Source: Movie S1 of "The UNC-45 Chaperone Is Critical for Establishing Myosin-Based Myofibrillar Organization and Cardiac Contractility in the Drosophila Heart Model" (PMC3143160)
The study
UNC-45 is a chaperone, a protein that helps the muscle motor protein myosin fold or accumulate. The authors use RNAi in the Drosophila heart to lower UNC-45, and examine heart function and structure. The adult fly heart is a tube with a wall of a single layer of contractile muscle cells.

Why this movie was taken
It compares beating hearts of 1-week-old adult flies. Two clips play one after the other, each given as 10 s: first "Control", then "unc-45 KD" (knockdown; unc-45 RNAi driven in the heart by Hand-Gal4). Controls for this driver carry Hand-Gal4 without the RNAi. The hearts were exposed by dissection (semi-intact preparation) and filmed with a high-speed camera, up to 200 frames per second. The image is greyscale, with no fluorescent marker mentioned. The scale bar reads 100 µm in the second clip; the number in the first is blurred. The bars differ in length on screen, so compare sizes with care. No clock is printed.

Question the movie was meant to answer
How do the heart walls move in each clip, in rhythm, width of the tube and extent of contraction, and do the two hearts differ?

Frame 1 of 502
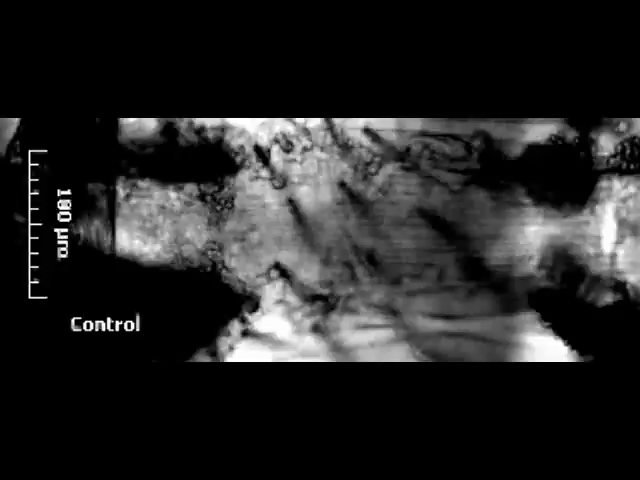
The control heart is a tube running lengthwise along the abdomen, its wall one layer of cardiomyocytes enclosing a lumen of hemolymph. In flies generally, the beat is myogenic: the muscle cells depolarise, calcium enters and is released from internal stores, and myosin heads pull on actin in mostly circumferential myofibrils, narrowing the tube. As calcium is cleared the cells relax, and elastic recoil and suspending alary muscles help it refill. That force depends on enough correctly folded myosin, which UNC-45 helps to provide, so the experiment asks how well a heart fills, shortens and keeps rhythm when the chaperone is scarce. This first clip, with normal UNC-45 expected, sets the baseline.

Here the tube is intact and exposed, with a pale, translucent wall and lumen seen by transmitted light. It is narrower at one end and widens into a broader chamber, where granular tissue, probably pericardial or fat cells, flanks its edges. The dark slanting rods crossing it are probably bristles of the dorsal cuticle beneath and not heart muscle, so they should stay still while the walls move. One frame cannot show whether the heart is in diastole or systole; that needs the wall's excursion over a beat.

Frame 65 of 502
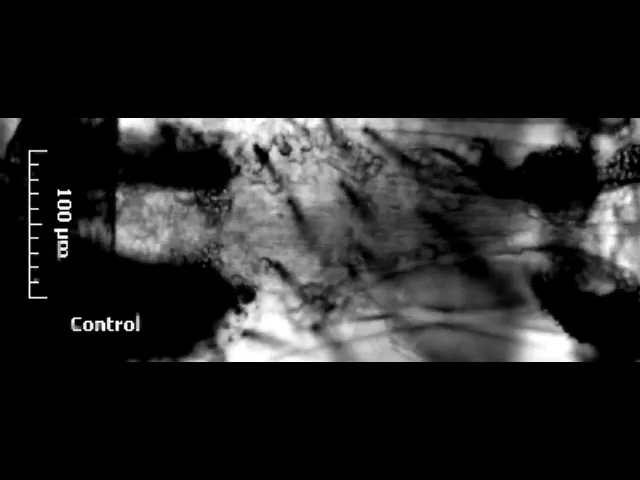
The control cardiomyocytes beat steadily, shortening strongly and then relaxing fully, so the first frame can now be placed in diastole. Four contractions peak near frames 8, 26, 45 and 63, about 0.7 to 0.75 s apart at the stated clip length. The chamber wall stays drawn in for only about 0.2 s of each cycle. At 45 both walls stand out as sharp, dark edges: the middle of the chamber has narrowed by roughly 40 to 50% and the narrow segment by about a quarter, and by about 50 the tube is wide again. Actomyosin pulling along mostly circumferential myofibrils would narrow the tube like this and eject hemolymph. The quick refilling fits calcium clearance with recoil from the wall and its suspending tissue.

Each beat starts in the middle of the chamber. At 42 its walls are already moving in while the narrow segment and far neck are still wide; the narrow segment follows and the neck closes last, about 0.05 s after the chamber. The narrow segment then lets go first. Activation therefore probably spreads from the chamber both ways. Frame 65 is the relaxing phase, with the narrow segment almost open and the far chamber and neck still squeezed. The slanting rods barely move, supporting a cuticular origin.

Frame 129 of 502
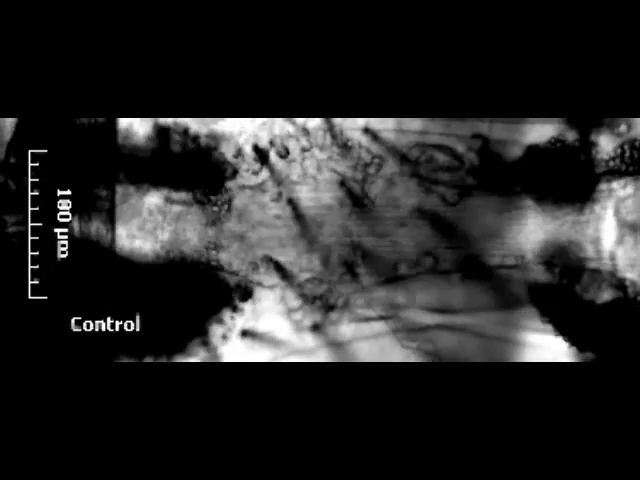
The control cardiomyocytes keep contracting and relaxing fully: between contractions the chamber returns to the same diastolic width (frames 76, 86 and 108), with no sign of residual tension. Contractions peak near 81, 99 and 117, about 0.7 s apart, and the next begins by 128, only about 0.57 s after the one before. The pacing is thus fairly even, with one early beat that still shortens as strongly as the others.

The two ends of the tube are out of step because they are caught in opposite phases of the same kind of wave. At 97 and now at 129 the heart is shortening: the chamber and narrow segment are drawn in, but the far neck is still open. At 118 it is relaxing: the narrow segment is wide again while the neck remains squeezed almost shut. In every beat here the middle of the chamber moves first, the narrow segment a few hundredths of a second later, and the neck last. This is probably depolarisation passing from cell to cell through gap junctions, and it would push hemolymph toward the neck.

The fine lengthwise lines across the relaxed chamber are probably the longitudinal muscle fibres that, in adult flies, underlie the heart ventrally (PMC3868535), rather than the circumferential myofibrils that narrow it.

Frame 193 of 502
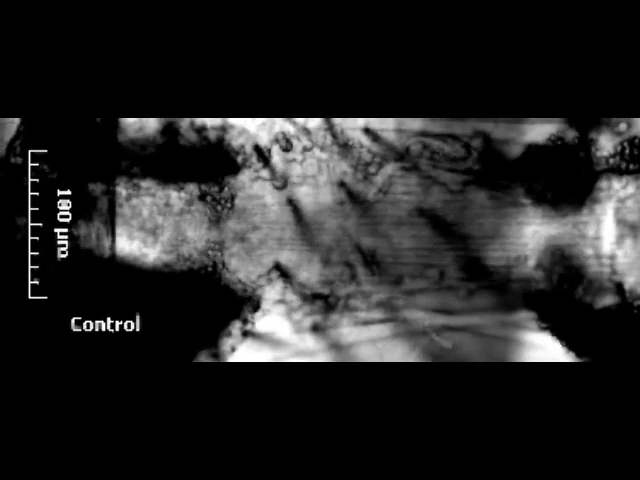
The control heart is still cycling between full relaxation and strong shortening, now at a steady pace: contractions peak near 131, 148, 165 and 183, a little under 0.7 s apart. The cardiomyocytes are relaxed at 140, 161, 172 and now 193, at the same chamber width as before to within about 3%. The middle of the chamber is drawn in for about 0.2 s of each cycle, so the tube spends roughly 70% of the time in or near diastole, which leaves time for calcium to be cleared and the lumen to refill.

At 182 both walls draw in along the whole visible length, about as far as at 45. The narrow segment shortens too, so its cells also generate force. In this beat the chamber starts clearly earlier, already narrowed at 180 while the narrow segment and neck are still wide. At 150 the heart is relaxing: the narrow segment is nearly open while the far neck is still squeezed, the same order as in earlier beats.

The paired granular clusters where the segment meets the chamber move toward each other at 182, so they are attached to the wall. They may be pericardial cells or belong to a valve or ostium.

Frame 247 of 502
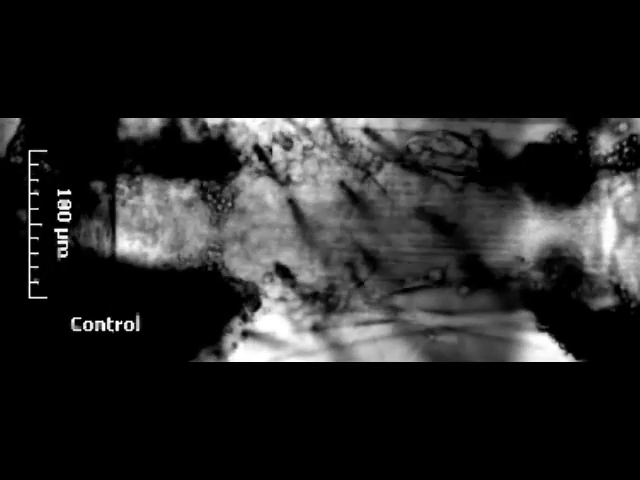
The control cardiomyocytes complete three more strong contractions, peaking near 199, 215 and 231, and then start another. The beats are about 0.64 s apart, slightly faster than before, followed by a longer gap of about 0.75 s. At 215 and 231 the walls draw in along the whole visible length and the narrow segment shortens with them, its attached granular clusters moving closer together. Within about 0.16 s of the peak at 231 the tube has refilled to its earlier outline, so crossbridges detach and calcium is cleared within that time.

The middle of the chamber now leads more clearly. It begins to narrow about 0.06 s before the narrow segment, about twice the earlier lead, and stays drawn in slightly longer, so activity probably spreads along the tube more slowly than at the start. At 247 this early phase is caught: the chamber walls are moving in while the narrow segment remains about as wide as in diastole. Hemolymph displaced from the chamber may be helping keep it full.

The control baseline is thus large excursions with full recovery in every beat and only modest variation in timing.

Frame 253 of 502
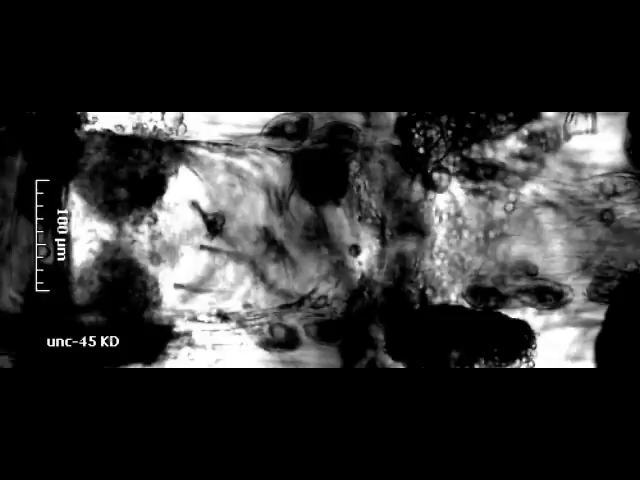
The last control beat repeats the wave: contraction begins in the middle of the chamber and reaches the far neck last. The chamber seen partly narrowed at 247 was shortening. Its walls move further in at 248, and by 249 the narrow segment has shortened too while the neck is still open. At 250 that neck is almost shut, and at 251 the neck and far chamber stay squeezed while the narrow segment and adjoining chamber widen again. Relaxation starting at the narrow end would help push hemolymph toward the neck. The wall takes about 0.1 s to draw in.

From 252 the movie shows a different animal, the unc-45 knockdown. Its wall is harder to trace, but if the lengthwise fibres beside the large, probably pericardial, cells mark the tube, one segment is about 145 µm wide, against about 80 µm for the middle of the relaxed control chamber. The second visible region, between its own such cells, is only about 85 to 90 µm, so how dilated this heart is depends on which segments correspond. Dilation would fit too little working myosin to generate systolic tension, and severe dilation has been reported after UNC-45 knockdown in fly hearts (PMC3868535). No wall shift is visible between 252 and 253, but so short a span could simply be diastole.

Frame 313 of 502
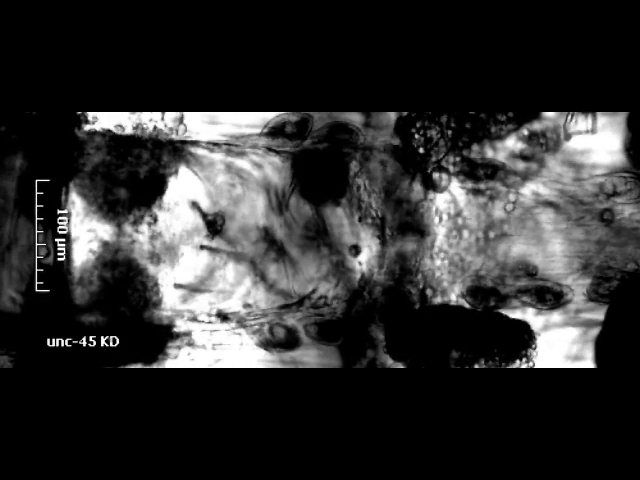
The knockdown heart does not beat here. Its presumed wall edges, the large cells beside them and the fibres crossing the tube hold the same positions in every frame from 253 to 313, with less than 0.2% change in the spacing of facing cells over about 2.4 s at the stated clip length. Simple diastole between beats is therefore unlikely: the control, beating about every 0.7 s, would have contracted three or four times. Neither a slow or sustained contraction nor a brief twitch is present above that level.

The tube stays wide, so the heart is paused in a relaxed state rather than locked in systole. Too little functional myosin could leave too few crossbridges to draw the wall inward, even if the cells still depolarise and release calcium; alternatively the trigger itself may be missing. Stillness alone cannot separate these from each other or from dissection damage, since neither voltage nor calcium is reported.

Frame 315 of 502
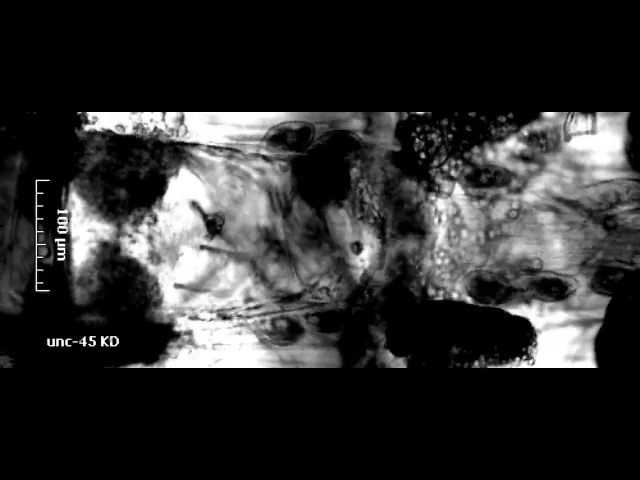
The knockdown cardiomyocytes do contract: after the long pause, both walls are drawn inward together between 313 and 315. The shift is slight at 314 and clear by 315, about 0.08 s at the stated clip length. The large, probably pericardial, cells on opposite sides move toward each other in both visible regions, as attached cells would when the wall shortens, while the slanting bristles stay still, which rules out a shift of the whole preparation.

The heart can therefore still be triggered, and some myosin is generating force. The pause was not a permanent stall, which makes an intermittent trigger more likely than a complete loss of contractile ability. So far, though, facing cells have approached by only 8 to 9%, against 40 to 50% narrowing of the control chamber, and the tube remains wide. Too few working crossbridges could explain this, but 315 may not be peak systole. The cells also lie outside the lumen, so they somewhat understate how far it narrows.

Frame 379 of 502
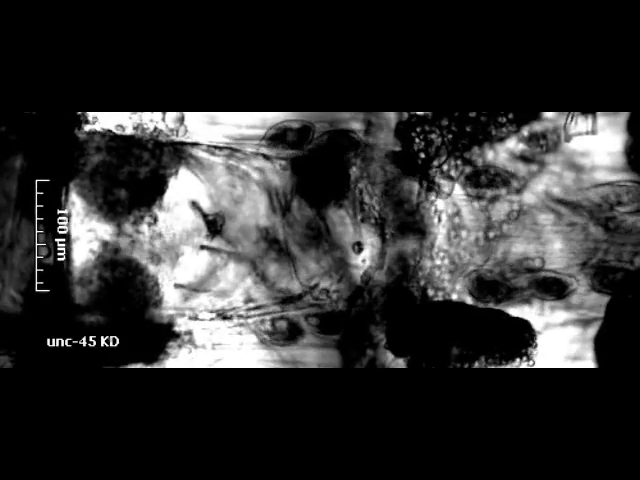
The knockdown cardiomyocytes go through a long, irregular bout, shortening weakly and repeatedly without ever relaxing completely. For roughly the first 0.6 s, to about frame 330, the segment with the clearest fibres stays drawn in almost continuously. From about 342 it re-contracts every 0.2 to 0.4 s (near 342, 347, 352, 357, 367, 373 and 378), faster than the control's 0.7 s. Between these the wall re-lengthens most of the way at about 343, 348, 354, 360 and 370, and less at 332, 336, 374 and 377. At 379 it is beginning to let go.

Facing pericardial-like cells move in opposite directions, so this is wall movement and not drift. At peak they are about 11% closer in that segment and about 15% closer in the other visible region. The lumen itself may narrow a little more, perhaps by a fifth, but stays wide, against 40 to 50% in the control chamber. The two regions are not always together: at 318 one re-lengthens by nearly half while the other holds.

The cells are thus being activated often, probably before the previous contraction has ended, and the hold at the start looks like fused activation. Too little functional myosin, or disordered myofibrils, could explain the small shortening, though neither is visible here.

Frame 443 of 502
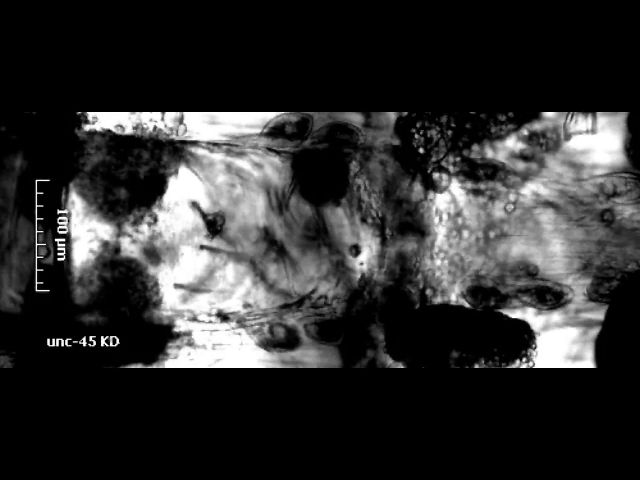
The knockdown cardiomyocytes let go at 380 and then stay quiet through 443, about 2.5 s at the stated clip length. The pericardial-like cells on opposite sides move apart in both visible regions, so 379 was a contracted state. Most of the re-lengthening is done within about 0.1 s; the last 1 to 3% of the width returns gradually over about a second, as if the stretched wall settles or a little tension fades. The cells and wall fibres then hold the same positions as in the first quiet stretch, so this steady wide state is diastole, and no twitch interrupts it.

The heart therefore works in a bout of weak contractions between two long pauses: rhythm as well as shortening is disturbed in this animal. Scarce working myosin would explain the small excursions, but not directly the pauses. Those may reflect pacemaking or conduction altered secondarily in a strained wall, or dissection damage; contractions too weak to resolve are also possible.

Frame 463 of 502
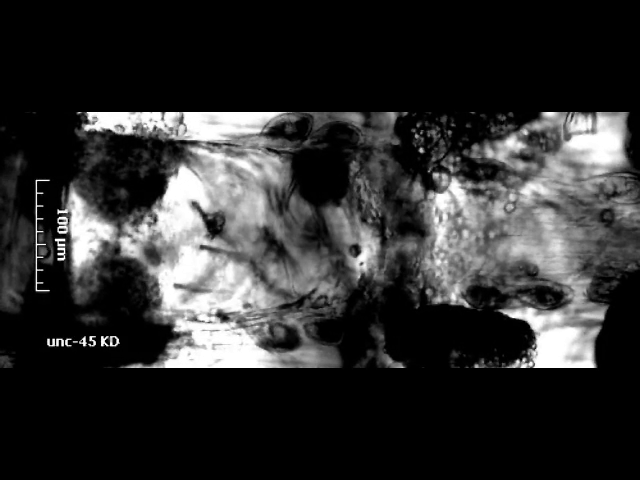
The knockdown cardiomyocytes stay relaxed: the pericardial-like cells, wall fibres and presumed tube edges hold their diastolic positions in every frame from 443 to 463, about 0.8 s at the stated clip length. The pause has now lasted about 3.3 s since the release at 380. The control, beating about every 0.7 s, would have contracted four or five times. Even a beat of the weak size seen earlier would have moved facing cells by a tenth or more, and nothing near that happens, so this is a real pause.

The tube also stays wide without creeping inward, so no slow tension is building up. Scarce myosin would limit force once the cells are triggered, whereas a pause suggests that the trigger itself is missing or fails to spread, or that contraction is too feeble to see. Without voltage or calcium signals, these cannot be told apart.

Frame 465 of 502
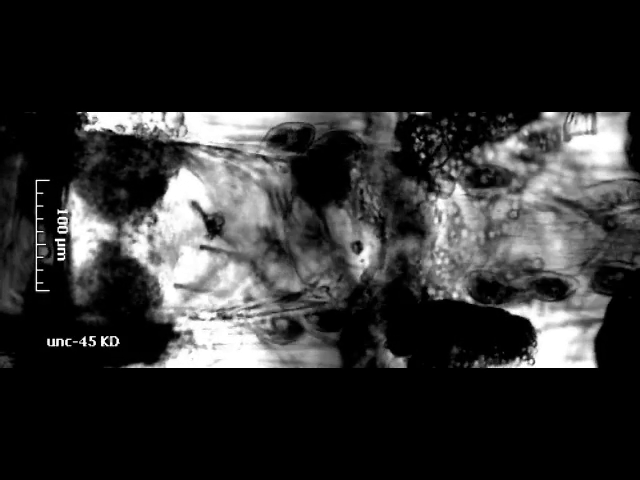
The knockdown cardiomyocytes end their pause with a new contraction, so the relaxed heart was still excitable. The wall starts to draw in at 464 and is clearly further in by 465, about 0.08 s at the stated clip length. Pericardial-like cells on opposite sides approach each other by about 9% in both visible regions while the bristles stay put, and 465 may not be peak systole. Dark oblique folds also appear, probably wall or attached fibres pulled taut, so the cells may understate local narrowing.

This onset closely matches the one after the first long pause in size and timing, and it takes about as long as the control's, although the wall travels far less. Triggering and spread therefore seem intermittent and not lost, while scarce working myosin or disordered myofibrils could limit how far the wall shortens. Why no contraction appears for seconds remains unknown.

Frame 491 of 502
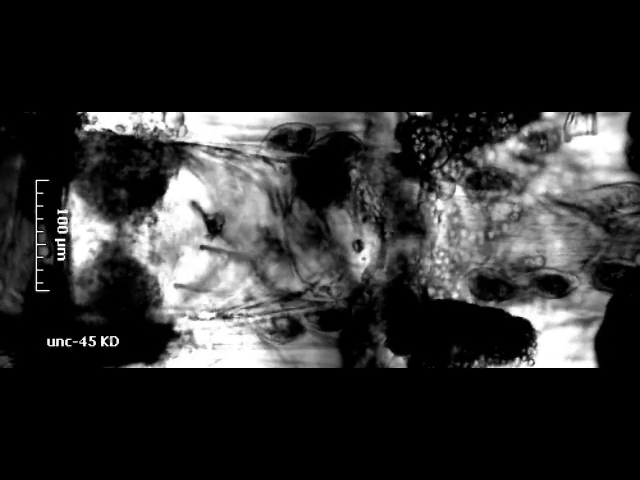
The knockdown cardiomyocytes hold their weak contraction, then let go briefly and shorten again. In the segment with the converging fibres, opposite pericardial-like cells stay about 11% closer than in diastole in every frame from 466 to 484, about 0.7 to 0.8 s at the stated clip length. The control chamber is drawn in for only about 0.2 s per beat. The cells then move apart, most clearly at 487, and close again by 491. The other region draws in further after 465, to about 15%, but the lumen stays wide. It also re-lengthens by about a third at 468, while the first segment holds, before settling into the same plateau, so the two regions are not fully coordinated.

This bout begins with a sustained contraction broken by brief partial relaxation, much as the earlier one did, and unlike the control. No separate beats appear during the plateau, so tension is maintained there. Probably activation repeats before calcium is cleared and fuses, or crossbridges release slowly; scarce myosin would explain the low force but not the prolonged hold.

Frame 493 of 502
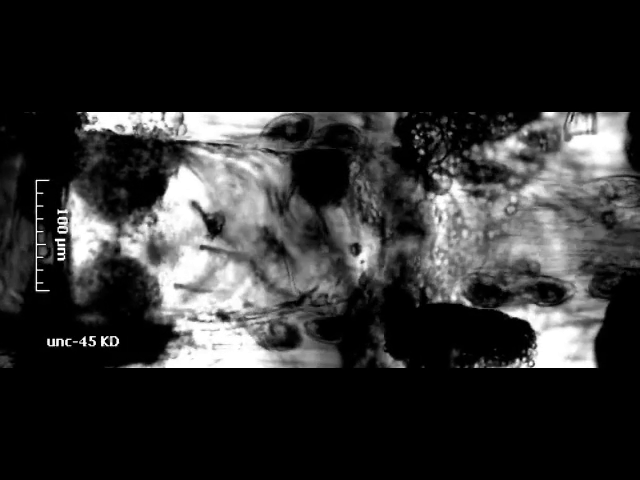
The knockdown cardiomyocytes let go abruptly, so this heart's main relaxation is not slow. Opposite pericardial-like cells move apart in both visible regions while the bristles stay put. Most of the widening is done by 492, about 0.04 s at the stated clip length. By 493 the segment with the converging fibres has almost stopped moving, about 1% short of its full diastolic width, while the other region still widens slightly. There the dark oblique folds vanish and fine lengthwise fibres show across the wall, as expected if the folds were drawn up by shortening.

Because the wall had re-lengthened by more than half at 487, the contraction seen at 491 lasted under about 0.2 s. My suggestion that crossbridges release slowly is therefore weakened. The hold from 466 to 484 more likely reflects repeated activation fused into one contraction, and the short contraction after it a single activation. Low force with quick release fits too few working crossbridges, with calcium clearance largely intact, though calcium is not measured.

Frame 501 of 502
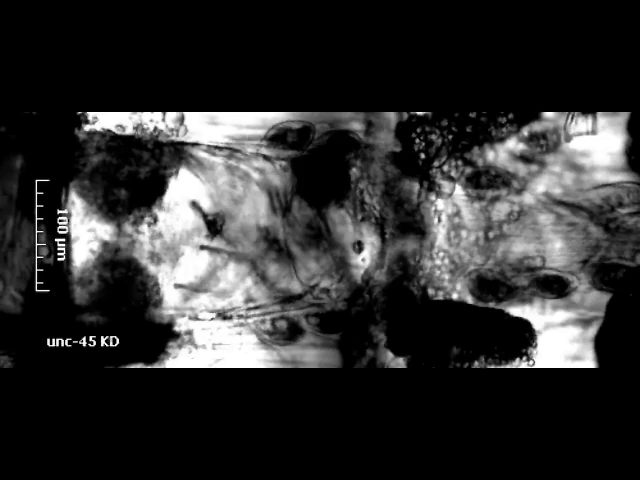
The knockdown cardiomyocytes shorten again after a near-diastole of only about 0.1 s, then mostly hold the contraction. The wall is at its widest at 494, starts to draw in at 495, and is nearly fully drawn in by 497, within about 0.12 s at the stated clip length. Pericardial-like cells on opposite sides approach by about 10% in one visible region and 14% in the other at 498, and the oblique folds return while the bristles stay put. From 497 to 501, about 0.16 s, the wall flickers by 2 to 3% but does not let go.

This is a short, slightly uneven hold, too brief by itself to show how long it would last, but of the same kind as the earlier plateau. Because onset and the previous release were both quick, prolonged or repeated activation and calcium elevation are a better guess than slow crossbridges, though neither is measured.

The control tube narrowed strongly, briefly and at a steady pace; this one shortens weakly in irregular bouts between long pauses. Too little working myosin could explain the weak shortening, while the rhythm defect is probably secondary. One heart of each kind cannot establish either.

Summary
The fly heart is a myogenic tube. Its cardiomyocytes are triggered electrically, calcium lets myosin pull on actin, and mostly circumferential myofibrils narrow the lumen. UNC-45 supports the supply of working myosin. Times assume 10 s per clip.

In the control clip, the heart beat 15 times, about every 0.7 s (0.57 to 0.75 s), each time shortening strongly and relaxing to nearly the same diastolic width. The middle of the chamber narrowed by roughly 40 to 50% and stayed drawn in for about 0.2 s. Each beat began in mid-chamber and reached the far neck last.

In the knockdown clip, the heart was still for the first 2.4 s. From 2.5 to 5.2 s it held a weak contraction and then re-contracted every 0.2 to 0.4 s without relaxing fully. It paused for 3.3 s, contracted again at 8.5 s, held until about 9.3 s, and re-contracted twice more before the clip ended. Facing cells approached by only 11 to 15%. Scarce working myosin probably explains the low force; myosin was not imaged.

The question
The movie answers this for these two hearts. Extent differs clearly: control walls move far inward and recover in every beat (for example 41 to 50), whereas knockdown walls shift slightly and the lumen stays wide (313 to 316, 463 to 484). Rhythm differs too: the control is steady with one early beat, while the knockdown alternates pauses (253 to 313, 380 to 463) with irregular bouts.

Width is less certain. Both scale bars read 100 µm. One knockdown segment is about 145 µm wide against about 80 µm for the control chamber, but the other region is only about 85 to 90 µm and the segments may not match.

One heart of each kind cannot establish the effect of UNC-45 loss. A second control and a second knockdown heart in the same study (Movie S4) show the same contrast, even beats about 0.8 s apart against bouts of weak contractions between pauses of a second or more, and reported work describes severe dilation after UNC-45 knockdown (PMC3868535).

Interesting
1. The knockdown heart pauses for seconds (253 to 313, 380 to 463), then restarts. Low myosin alone would not silence the trigger, so wall strain may disturb pacemaking or conduction, or contractions may be too weak to see. I am confident of the pauses and unsure of their cause. Intracellular voltage recording or calcium imaging, alongside high-speed video of many hearts, would test it.

2. It holds contractions (315 to 330, 466 to 484), yet starts and releases quickly (491 to 493) and at other times re-contracts faster than the control. At 318 and 468 one region partly lets go while the other holds. Repeated, fusing activation fits better than slow crossbridges. I am confident of the holds, less of the reason. Simultaneous calcium and wall-motion recording would separate these, especially if repeated after restoring UNC-45.

3. Every control beat starts in mid-chamber, and the far neck closes last, about 0.05 to 0.08 s later, while the narrow segment relaxes first. This suggests a wave that spreads both ways and pushes hemolymph toward the neck. The wave is seen; the flow is not. Calcium imaging along the tube with tracer beads could test both, and whether knockdown slows or blocks the wave.

